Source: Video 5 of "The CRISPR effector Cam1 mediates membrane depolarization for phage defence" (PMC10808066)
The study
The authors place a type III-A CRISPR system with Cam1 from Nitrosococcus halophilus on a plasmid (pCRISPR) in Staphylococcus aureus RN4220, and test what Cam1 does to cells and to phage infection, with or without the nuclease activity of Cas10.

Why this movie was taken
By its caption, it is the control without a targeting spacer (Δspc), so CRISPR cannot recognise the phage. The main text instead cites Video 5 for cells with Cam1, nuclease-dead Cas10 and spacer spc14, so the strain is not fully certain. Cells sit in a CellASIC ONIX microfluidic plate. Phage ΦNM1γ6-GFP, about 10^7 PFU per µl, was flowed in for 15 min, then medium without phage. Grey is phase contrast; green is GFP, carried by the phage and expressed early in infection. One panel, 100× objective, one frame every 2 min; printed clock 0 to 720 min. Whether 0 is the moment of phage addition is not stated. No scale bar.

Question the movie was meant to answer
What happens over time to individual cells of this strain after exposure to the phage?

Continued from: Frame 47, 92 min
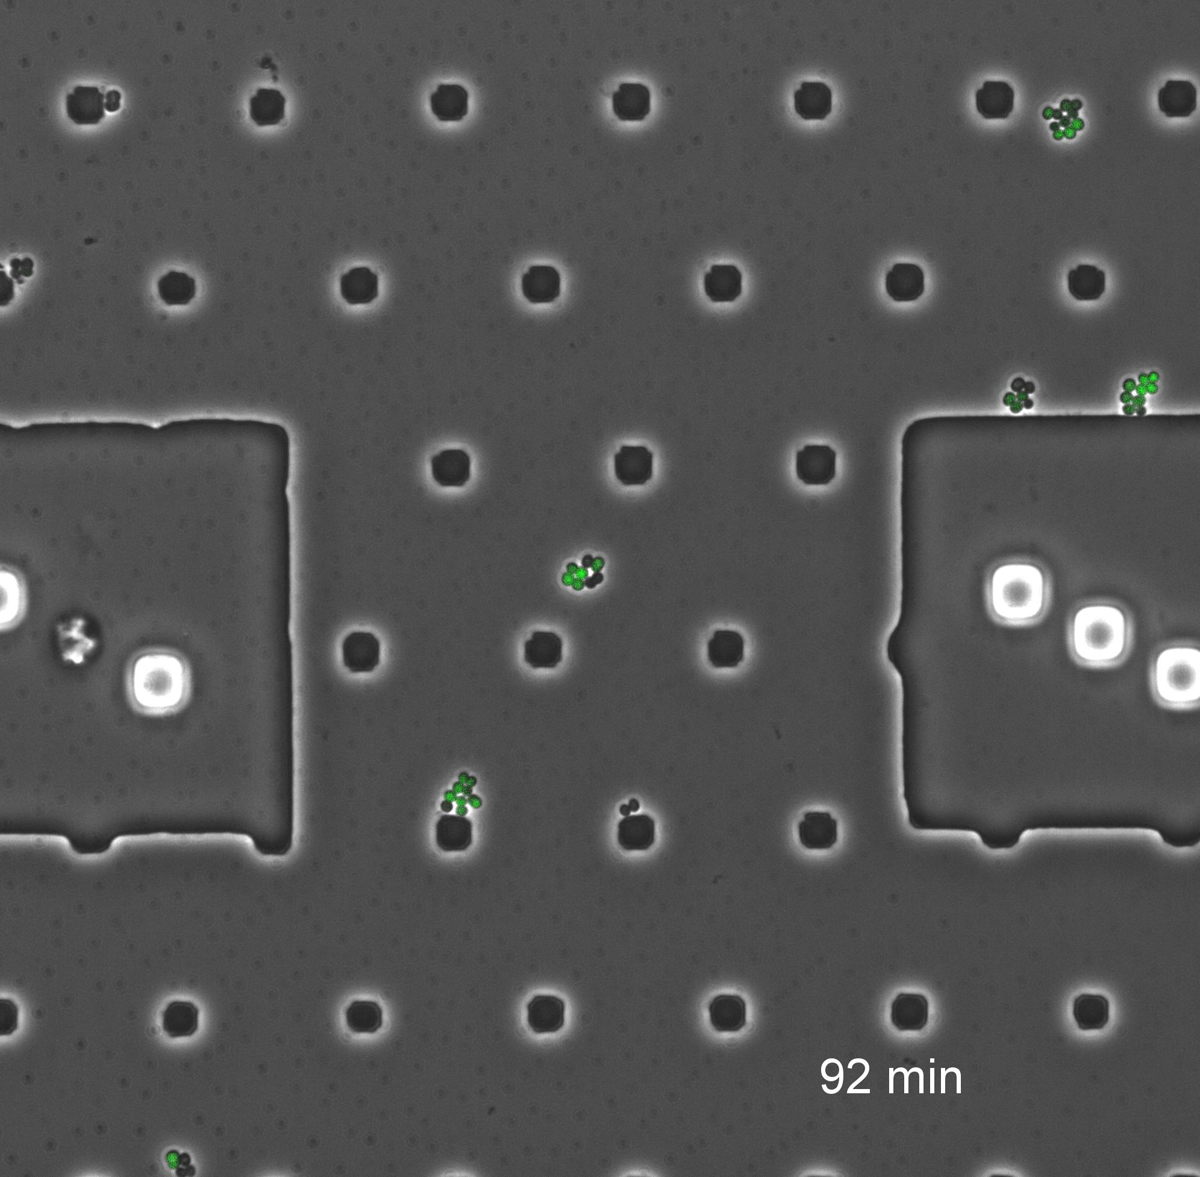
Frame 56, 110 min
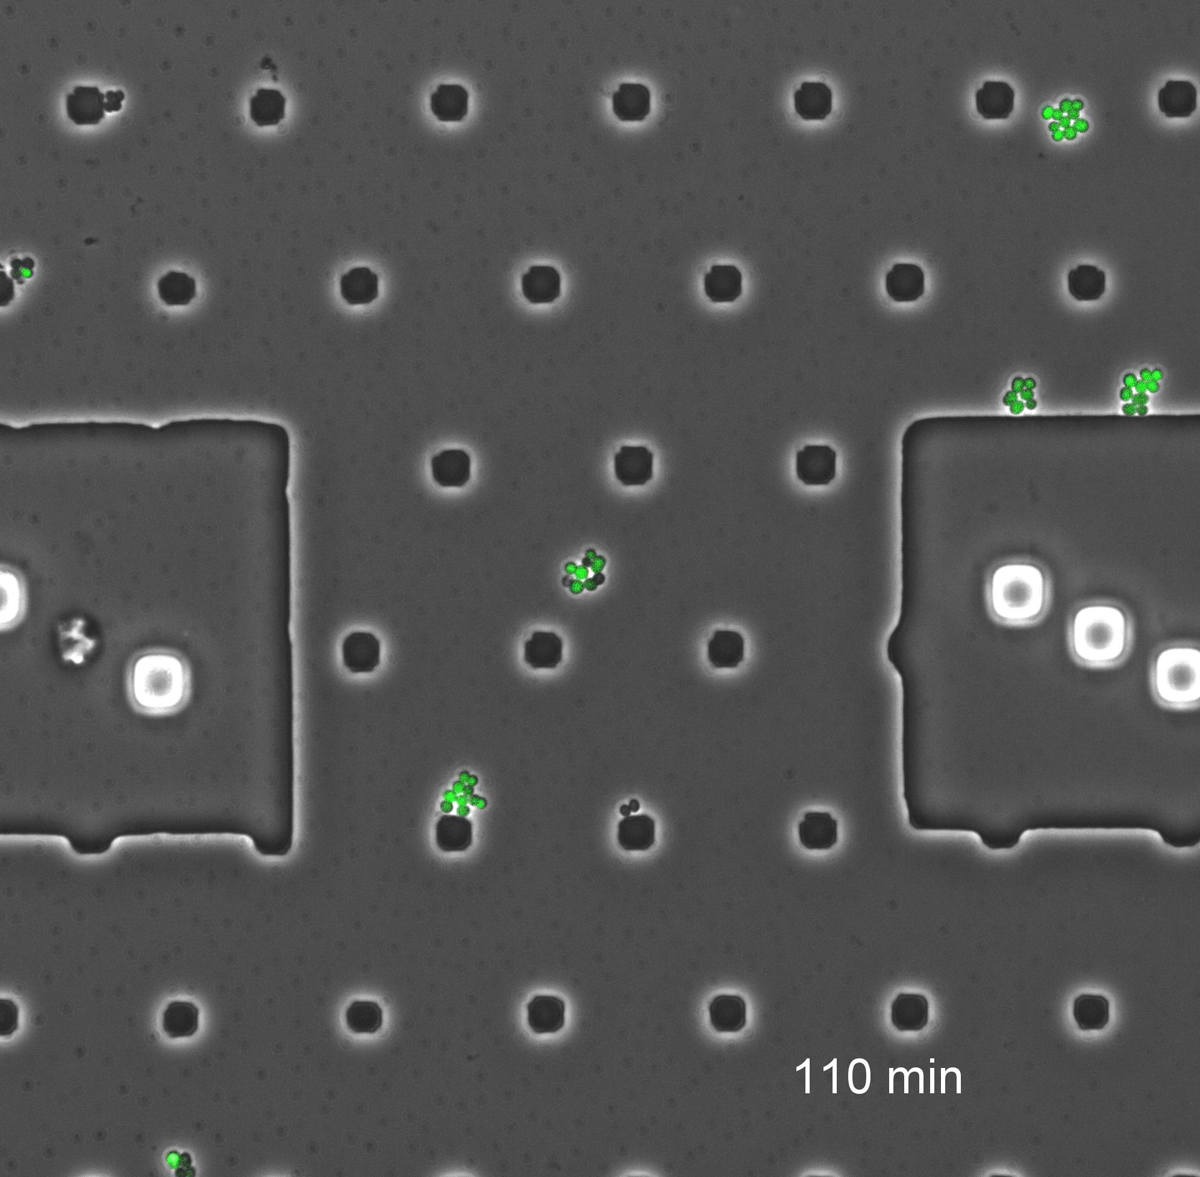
Phage gene expression is deepening in the infected cells and reaching cells that were dark, and the first host cell has now burst. In the open-field cluster, one well-lit coccus at the edge loses its GFP between 104 and 106 min and becomes a pale, shrinking body, while its neighbours keep brightening. A loss this sudden, confined to one cell, fits envelope rupture by phage lysis proteins about 25 min after GFP appeared in this group.

Elsewhere, GFP brightens steadily in the top-right group and along the wall, and the dark cocci of the left wall group gradually light up too. At the left edge, one coccus now clearly expresses GFP among dark or barely lit neighbours. These latecomers probably adsorbed phage later or received fewer genomes. Most light up before the first burst, so released progeny are an unlikely source.

The infected groups gain few cells, as expected if phage diverts host resources, although Cam1-driven arrest would look similar. The upper-left doublet, still dark, becomes four cocci around 98 to 100 min. It is therefore dividing, and the earlier suggestion that low metabolism keeps it dark is weakened; it may have escaped infection. One burst does not settle which strain this is.

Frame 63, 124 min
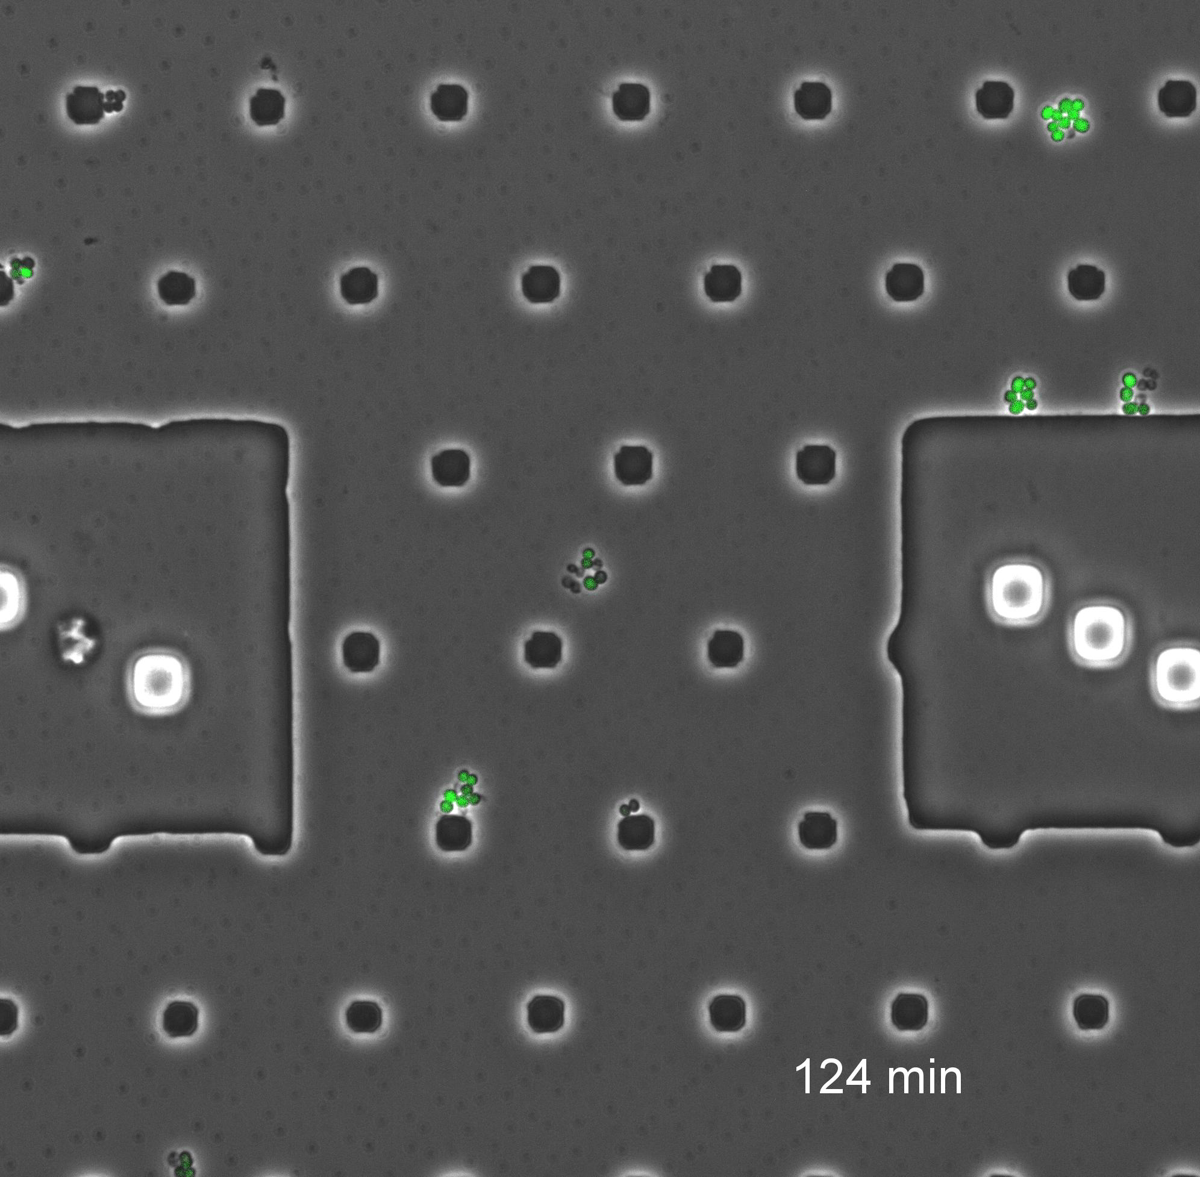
Phage infection is now ending in host lysis across several groups, following the first burst at 106 min. Single cocci lose their GFP within one or two 2-min frames after brightening slowly, leaving dull, shrunken remnants among fluorescent neighbours. The bright bottom-left coccus is gone by 112 min, and two post-column cells and most of the bright open-field cells follow between 116 and 122 min. The right-hand wall group loses cells one after another from 118 to 124 min, the top-right group loses its first at 118 min, and one left wall coccus dims at 122 to 124 min while its neighbours stay bright.

Loss this abrupt and cell-by-cell points to envelope rupture, probably by phage holin and endolysin, and not to bleaching or falling expression. These bursts come roughly 28 to 40 min after GFP appeared, with the brightest cells often among the first, as expected if they were infected earliest.

Cam1-driven membrane depolarisation alone should not release a protein as large as GFP, so these cells were not protected. That does not identify the strain: in the companion movie captioned spc14 with nuclease-dead Cas10 at the same phage dose, many cells also lose GFP over these minutes. The dark upper-left group stays intact.

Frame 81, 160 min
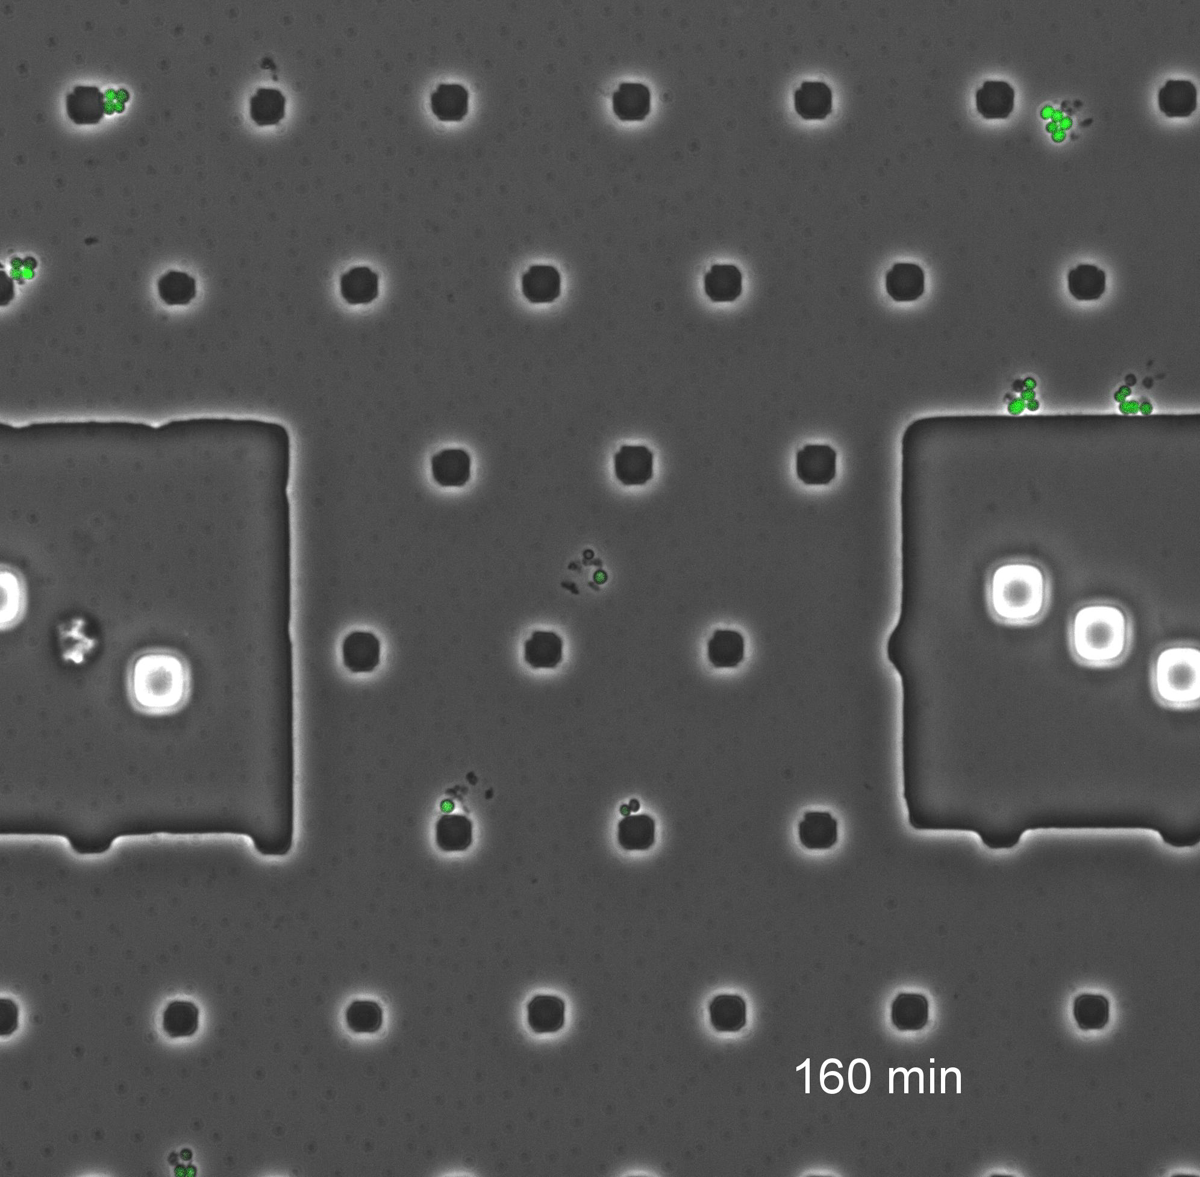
Lysis is now spreading through most infected groups while phage begins expressing in the last dark ones. The post-column group collapses stepwise, from about six or seven fluorescent cocci to one by 152 min, leaving shrunken, dark remnants. The open-field cluster is down to one coccus. The top-right group loses roughly half its fluorescent cells, the right-hand wall group its brightest, and the left wall group one by 128 min and a brighter one by 160 min.

The upper-left group, which seemed to have escaped, missed only the first wave: GFP appears at about 128 min and strengthens in its four cocci, while one of the two lower-post cocci is faintly fluorescent. The delay of about 22 min after the first burst is close to the roughly 20 min between probable phage arrival and first GFP. Progeny phage may therefore have infected the upper-left cells, although delayed infection from the original pulse remains possible.

Some wall and top-right cocci have stayed fluorescent and unlysed for about an hour or more. Variable infection timing or slow phage development could explain this, as could partial Cam1 protection. No group visibly resumes growth. Lysis this widespread shows unprotected cells but does not identify the strain, because the companion movie captioned spc14 with nuclease-dead Cas10 loses at least as much of its GFP.

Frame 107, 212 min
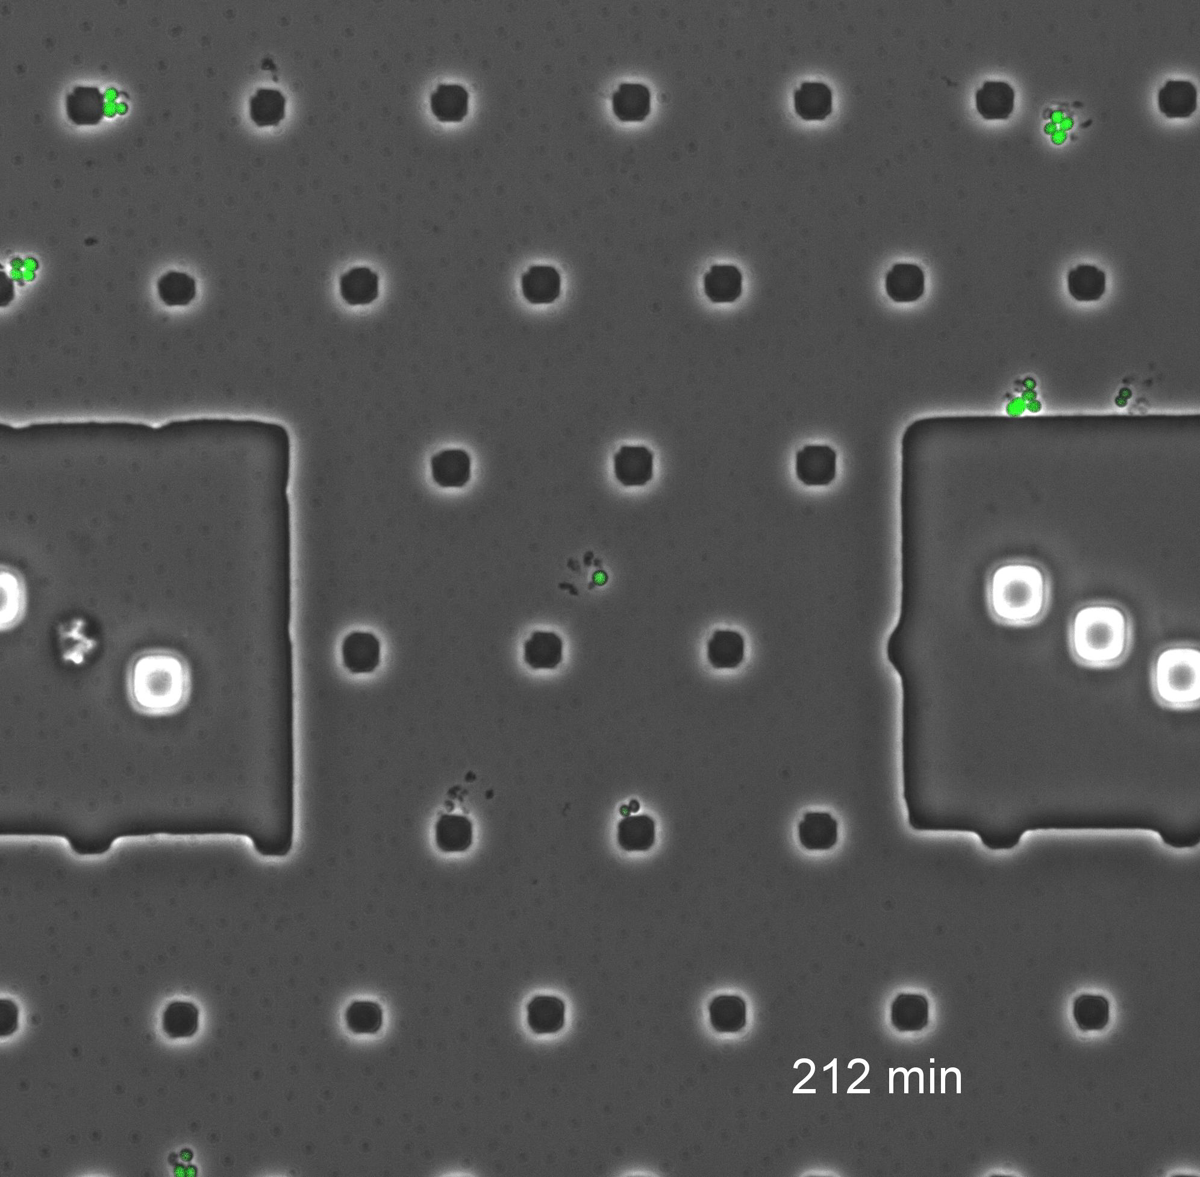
Phage-driven lysis continues but slows, leaving intact infected cells that express phage genes without visibly dividing. The right-hand wall group is down to three fluorescent cocci by 164 min and loses another at 194 to 196 min; its last two are dim but still there at 212 min. The final post-column coccus brightens slightly until about 200 min, then is a dark remnant by 204 min, so phage expression was still active before its envelope probably ruptured. The upper-left group loses its first coccus by 190 min and the top-right group one more by 198 min.

Infection also fills in at the left edge, where cocci that were dark or dim beside a fluorescent neighbour now shine. Local progeny phage could explain this, although no burst is visible there and delayed expression from the first pulse remains possible.

The left wall group stays bright and unlysed, the last open-field coccus brightens slowly, and the one fluorescent lower-post coccus stays dim. Their slow lysis may reflect weak host metabolism or late infection. Partial Cam1 protection would also fit, but GFP reports neither membrane potential nor Cam1 activity, so the strain remains unresolved.

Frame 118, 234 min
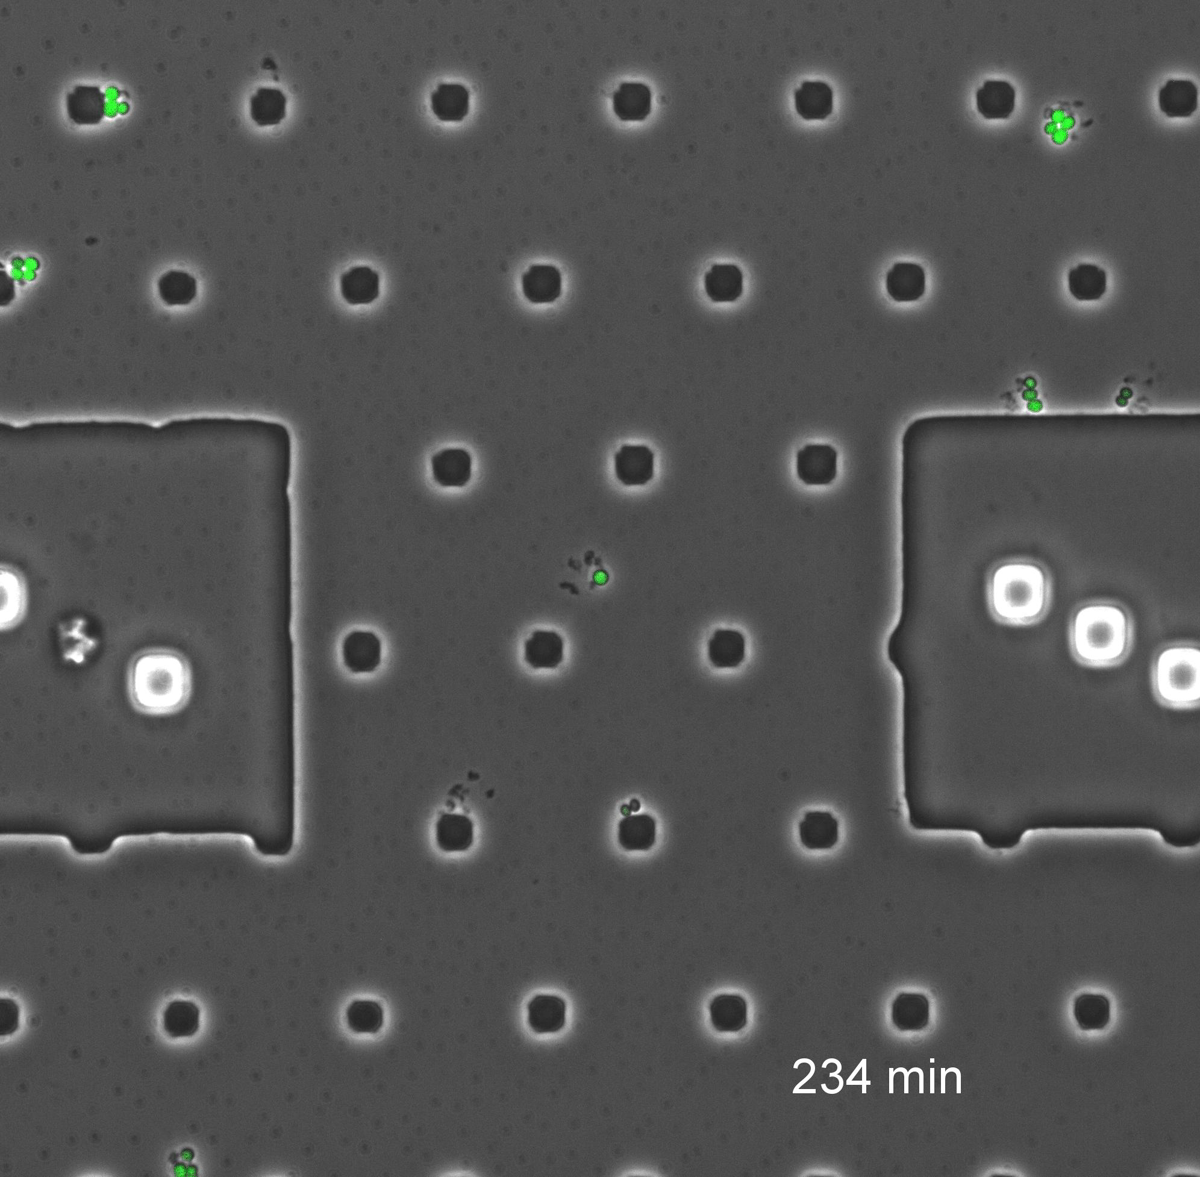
Phage-driven lysis has become rare, and the one clear event is in the left wall group, where the brightest, enlarged coccus or unseparated pair bursts. It keeps strong GFP through 222 min, is a non-fluorescent, slightly smaller but still compact, phase-dark body at 224 min, and is reduced to faint fragments by 226 min. GFP therefore escapes within two minutes, before the body falls apart. This would fit endolysin first breaching the wall, so that turgor ruptures the membrane and soluble protein spills out, with the weakened shell then collapsing. The frames do not show the enzymes themselves.

The three cocci touching it keep their GFP and shape, so each cell lyses on its own timetable.

The other survivors, including the top groups, the left-edge group and the lone open-field coccus, stay fluorescent without clear division or lysis, and the right-hand wall pair and the fluorescent lower-post coccus stay dim. Retained GFP shows largely intact envelopes, not viability. Stalled phage development in poorly active hosts and partial Cam1 protection both remain possible.

